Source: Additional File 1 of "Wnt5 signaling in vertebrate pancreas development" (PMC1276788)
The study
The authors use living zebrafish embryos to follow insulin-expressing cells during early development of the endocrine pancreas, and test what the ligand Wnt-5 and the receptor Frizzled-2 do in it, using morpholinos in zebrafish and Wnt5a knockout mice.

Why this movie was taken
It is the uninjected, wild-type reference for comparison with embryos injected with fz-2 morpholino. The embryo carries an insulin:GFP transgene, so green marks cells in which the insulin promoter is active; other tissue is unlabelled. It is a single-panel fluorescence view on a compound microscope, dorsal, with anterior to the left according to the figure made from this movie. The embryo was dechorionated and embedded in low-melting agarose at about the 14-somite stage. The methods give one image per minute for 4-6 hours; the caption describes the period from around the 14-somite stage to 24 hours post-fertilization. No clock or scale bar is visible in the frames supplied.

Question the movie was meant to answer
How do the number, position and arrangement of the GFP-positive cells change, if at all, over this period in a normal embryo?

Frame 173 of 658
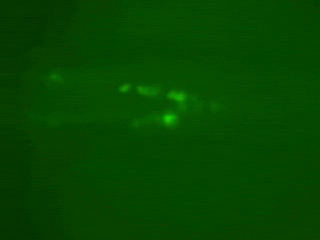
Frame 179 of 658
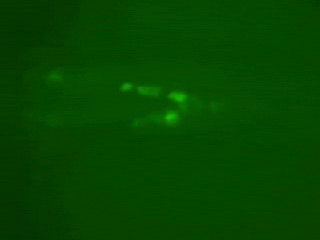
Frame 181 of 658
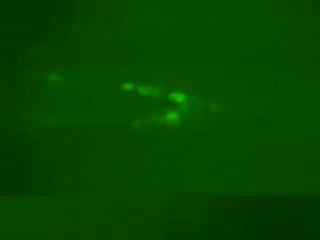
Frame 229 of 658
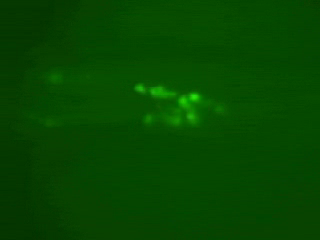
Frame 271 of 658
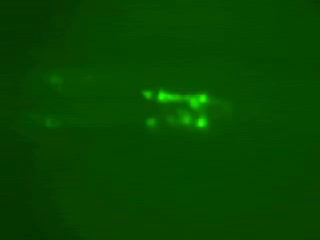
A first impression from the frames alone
The cells gather mainly by a long posterior translocation, with only modest midline convergence. Seen: both sides move posteriorly by more than the length of the final islet while the far anterior signals hardly move. The side-to-side gap narrows far less, and it even widens posteriorly around frame 271. The background frames the process as cells gathering, so a dominant movement along the body axis is not obvious from it. Inference: the endoderm could be extending and carrying the cells, the cells could be migrating posteriorly, or both. If Wnt-5/Fz-2 acts on this axial movement, a scattered morphant could reflect failed posterior travel or compaction rather than failed attraction to the midline.

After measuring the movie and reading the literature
Insulin cells gather mainly by moving backward
In one normal zebrafish embryo the first insulin-making cells form an islet mostly by travelling tailward, with little inward movement, and this movie's own caption already says so.

The central test, movement relative to the cells' own endoderm, cannot be run: neither movie marks endoderm or somites. What follows is displacement in one wild-type and one morphant embryo.

The observation is correct. In wild type, 16 of 19 tracks within the insulin:GFP group move more than 5 px tailward after drift correction, 3 stay within 5 px and none moves forward beyond that; three further tracks are static faint signals in front of the group. From frame 173 to 525 the rear edge moves 61 px and the centroid about 56 px, while the final islet is about 43 px long. Far anterior signals shift 3-9 px the other way. The gap between rows at the anterior end closes from 36 to 17 px by frame 349. The posterior widening near frame 271 is only about 5 px.

Movement is not uniform. The faint posterior-most cell advances 13 px in 256 frames, and cells slow towards the posterior site. I had read this as compaction during the whole window, but that is threshold-dependent: length is unchanged at two thresholds and falls only at the lowest. Firm shortening comes after frame 525, as the stragglers join. Carriage by a sheet moving as a whole therefore remains possible.

In the fz-2 morphant, drift-corrected length grows from 112 to 123 px and left-right spread falls from 16.5 to 9.8 px; all four thresholds agree in direction. Tracks are mixed: 3 of 11 posterior, 3 anterior, 5 within 5 px. Net posterior travel is absent and narrowing persists, which fits the reader's suggestion, but mixed directions also fit the authors' word 'random'. Abnormal body shape in morphants is an untested alternative.

The central claim is not new. This movie's caption says the cells actively migrate posteriorly and that net midline movement is an indirect result of convergent extension. Figure 1O plots it, and the text gives 0.3 µm/min posterior progression against -0.02 in morphants. Figure 5 and its text show morphant markers scattered along the body axis. The authors tested carriage using rhodamine-labelled neighbours, whose tissue is not identified. The nearest other paper opened reports that endoderm has mostly finished midline movement by 16 somites, unpolarised.

Two cautions for reuse: Figure 1I-N are mirrored relative to the morphant movie, and Figure 1's time labels do not fit one-minute frames, whereas the published speed does.

What is left is a small quantitative addition from one embryo per condition.

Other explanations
1. Embryo drift: against, anterior signals move 3-9 px the opposite way while the group moves ~55-60 px. 2%.
2. New posterior cells switching on: contributes to centroid and bright edges (threshold-100 length 5 to 56 px), but 16 of 19 tracks and the anterior edge move as well. As sole cause 3%.
3. Carriage by moving or extending endoderm: Additional File 2 argues against carriage with lateral neighbours. My argument that extension would lengthen the group is weak for frames 173-525, because length is unchanged at thresholds 25 and 50. A sheet moving as a whole remains possible. About 25% as main cause.
4. Projection, tilt or bloom hides medial movement: single-plane widefield; 10% that it changes the ranking.
5. Morphant defect is failed midline attraction: left-right sd falls at 4 of 4 thresholds in the one morphant, and Fig 5 morphant patches are separated along the axis. 15%.
6. Morphant scatter follows from abnormal body axis: morphants in Fig 4 have curved or short tails. Not testable here; 25%, not exclusive of failed travel.

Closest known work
PMC1276788 (source, opened): same embryo, same conclusion. Left as new: only the speed difference along the axis and the numbers for left-right narrowing in the morphant.
PMC5450312 (opened in passages), nearest other paper: endoderm has predominantly finished midline movement by 16 somites, is unpolarised while doing so, and is wider or split in PCP mutants. Same: small, non-active medial component. Differs: sox17 endoderm width, no tracking of insulin cells along the axis.
PMC5818004 (opened in passages): larval endocrine cells coalesce by PI3K-regulated protrusions; later stage, no posterior translocation.
PMC7546031: search result only, not opened.

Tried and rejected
First edge script returned nothing, rerun as a check. Phase correlation of S3 haze was incoherent, replaced by chained profile matching, which recovers an imposed 3-px shift in both movies. Late lateral widths dropped for saturation. Uniform translation rejected by position-dependent speed. Embryo drift rejected. My earlier claim of axial compaction during frames 173-525 was withdrawn as threshold-dependent; shortening is firm only after frame 525.

